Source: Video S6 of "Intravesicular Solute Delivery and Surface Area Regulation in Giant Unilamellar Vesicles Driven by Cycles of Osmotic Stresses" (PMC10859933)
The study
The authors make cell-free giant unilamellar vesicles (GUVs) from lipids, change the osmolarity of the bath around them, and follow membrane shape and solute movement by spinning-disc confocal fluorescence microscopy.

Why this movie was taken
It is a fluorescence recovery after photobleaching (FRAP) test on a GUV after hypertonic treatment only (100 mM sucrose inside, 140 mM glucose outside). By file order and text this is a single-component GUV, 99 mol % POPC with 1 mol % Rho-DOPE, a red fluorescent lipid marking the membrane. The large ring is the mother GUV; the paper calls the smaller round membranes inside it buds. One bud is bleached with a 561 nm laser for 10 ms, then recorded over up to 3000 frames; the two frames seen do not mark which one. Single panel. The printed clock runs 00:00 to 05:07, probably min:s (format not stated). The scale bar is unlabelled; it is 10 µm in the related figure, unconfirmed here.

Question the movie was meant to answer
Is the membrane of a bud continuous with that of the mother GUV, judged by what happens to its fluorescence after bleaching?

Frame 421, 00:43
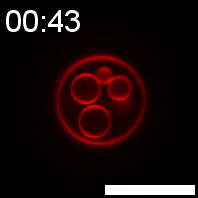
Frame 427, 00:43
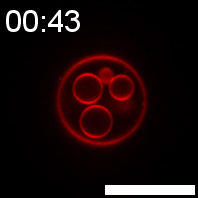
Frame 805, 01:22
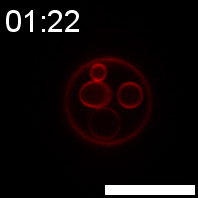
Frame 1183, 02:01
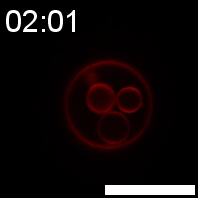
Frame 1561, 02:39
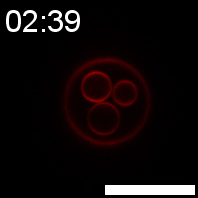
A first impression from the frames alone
Refill of the bleached bud looks single-exponential and may be too slow for a simple pore-like neck, suggesting a long thin tubule. Seen in frames: the lower bud goes from almost no Rho-DOPE after the bleach to about a quarter of its starting rim signal at 01:22, a little over a third at 02:01 and about 40% at 02:39, then stays there. The mother's dark side refills in 10-20 s. Inference: relative to the plateau, these values give roughly one time constant of about 40 s, as expected for first-order exchange through one bottleneck. Established theory: diffusion to a tiny neck slows only logarithmically with neck radius. For a bud about 3.5 µm wide (if the bar is 10 µm) and a typical fluid-bilayer diffusion coefficient of several µm²/s, a short neck even about 10 nm in radius should refill the bud in roughly 10 s. A 40 s time constant would suit a tube some tens of radii long. The link may therefore be a nanotube like those on other buds, not the hourglass neck usually drawn. An intermittently closed neck would also fit.

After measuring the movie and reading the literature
Slow bud refill does not require a tubule
In one vesicle, a bleached bud refills slowly, over about a minute, but the case for a long thin connecting tube rested on reading the scale bar at half its stated length, and at the stated scale a short narrow neck can be slow enough.

After one bud in a giant vesicle is bleached, fluorescent lipid returns to it slowly. The first reader thought this too slow for a simple neck and proposed a long thin tubule. The evidence is one bleached bud in one vesicle. The test that would decide, lipid diffusion measured in the same vesicle, was run two ways and gave 2 to 36 µm²/s, so it failed.

What is seen: bud fluorescence falls to 2-5% of its start, then climbs to about 0.2 at 34 s, 0.3 at 75 s and 0.44 at 115 s. The bleach also halved the mother's signal, so the plateau is equality with the mother, about 0.41. Better-constrained fits give 47-69 s, though some rim fits run to 120-180 s. The paper's Fig 1i plots this recovery; read by eye it gives about 51 s. A single exponential is adequate for the disc signal but leaves systematic residuals in the rim signal, and three refocusing episodes interrupt the record.

The tubule argument fails on scale. The reader assumed a 10 µm bar; the supplement states 20 µm, and Fig 1h, with a 10 µm bar about half as long relative to the same vesicle, agrees. The bud is about 7 µm wide and has four times the assumed area. In a model checked numerically, a 10 nm short neck gives 99, 60 and 32 s at diffusion coefficients of 3, 5 and 9.3 µm²/s. The wrong bar gives 22, 13 and 7 s, the source of the mismatch. A 50 nm tube 2 µm long gives 119-369 s, longer than seen.

What is untested: the connector itself. At a published POPC value of 9.3 µm²/s a short neck is 1.5-2 times too fast, and a short tube, such as 10 nm by 100 nm, predicts 56 s. So a short submicroscopic tube remains possible; the long tubule is unsupported rather than strictly excluded.

Rate may also be a poor guide to connector shape. The right bud, which carries a visible tether, approaches the mother in about 39-59 s, similar to the bleached bud. This is a single comparison; the left bud behaves differently and could not be measured well.

As a control, the one bleached bud in Video S8, after osmotic cycling, shows no measurable recovery in 20 s and none by eye later.

Neck-retarded refill of a compartment attached to a giant vesicle is already published (PMC11214096), and the geometry is solved (PMC3365919). What remains is an ordinary result the authors already plot, plus an open question about one neck.

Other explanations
1. Short submicroscopic tube, about 5-20 radii long. For: fits at D of 8-10; the measured POPC value of 9.3 lies there. Against: not needed at D of 4-6; D in this vesicle is undetermined. 22%.
2. Long thin tubule, tens of radii (first reader's claim). For: a bright tether reaches the right bud in the same GUV, 1 of 3 large buds. Against: predicted 119-369 s for a 50 nm x 2 µm tube; no link to the lower bud is resolved; the right bud, with a visible tether, approaches the mother in ~39-59 s, similar to the bleached bud. That is one comparison, and the tether was not shown to be its link to the mother. 6%.
3. Intermittently closed neck. For: apparent rim step at 85-92 s. Against: disc signal smooth there. Not excluded; 5%.
4. Artefact of focus, bleaching or clipped display. Against: disc and rim agree, plateau equals the mother's level, S8 does not recover. It can shift tau but does not create the recovery.
Percentages are my judgement and overlap slightly.

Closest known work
Nearest: PMC11214096 (opened at FRAP passages). FRAP of a double-membrane sheet joined by a neck to a giant vesicle; one exponential; half-time 3-5 times that of the mother, attributed to the neck. Same: slow, neck-limited refill of a whole attached compartment. Differs: sheet rather than spherical bud, ATPS vesicle.
PMC3365919 (opened): sphere-plus-neck diffusion theory with log and L/a terms; for dendritic spines.
PMC4853705 (opened): D = 9.3 in POPC GUVs, literature 3-10. Parameter only.
PMC7322398 (opened): D about 1 in DOPC GUVs; shows the spread.
PMC6081385 (abstract only): inward nanotubes on deflated electroformed GUVs.
Left as new: nothing established; only an undecided neck geometry in one vesicle.

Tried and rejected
- D from the mother's top-bottom contrast: 9-36 by window and sectors. Repeated as a first-harmonic projection: 2.3-8.1 with zero baseline, 10.5-18 with free baseline. Inconclusive; it does not favour my reading.
- Rim-only fits: biased by the focus change at 85-92 s (tau 52-180 s); disc integration preferred.
- First bud tracker locked onto the mother wall; replaced.
- Left bud: stays ~0.13 above the mother, tau undefined (50-970 s). It hints that buds differ, but it overlaps a smaller bud.
- S8 tracking after ~01:04 gives false rings and one pre-bleach frame was mis-tracked; not used.

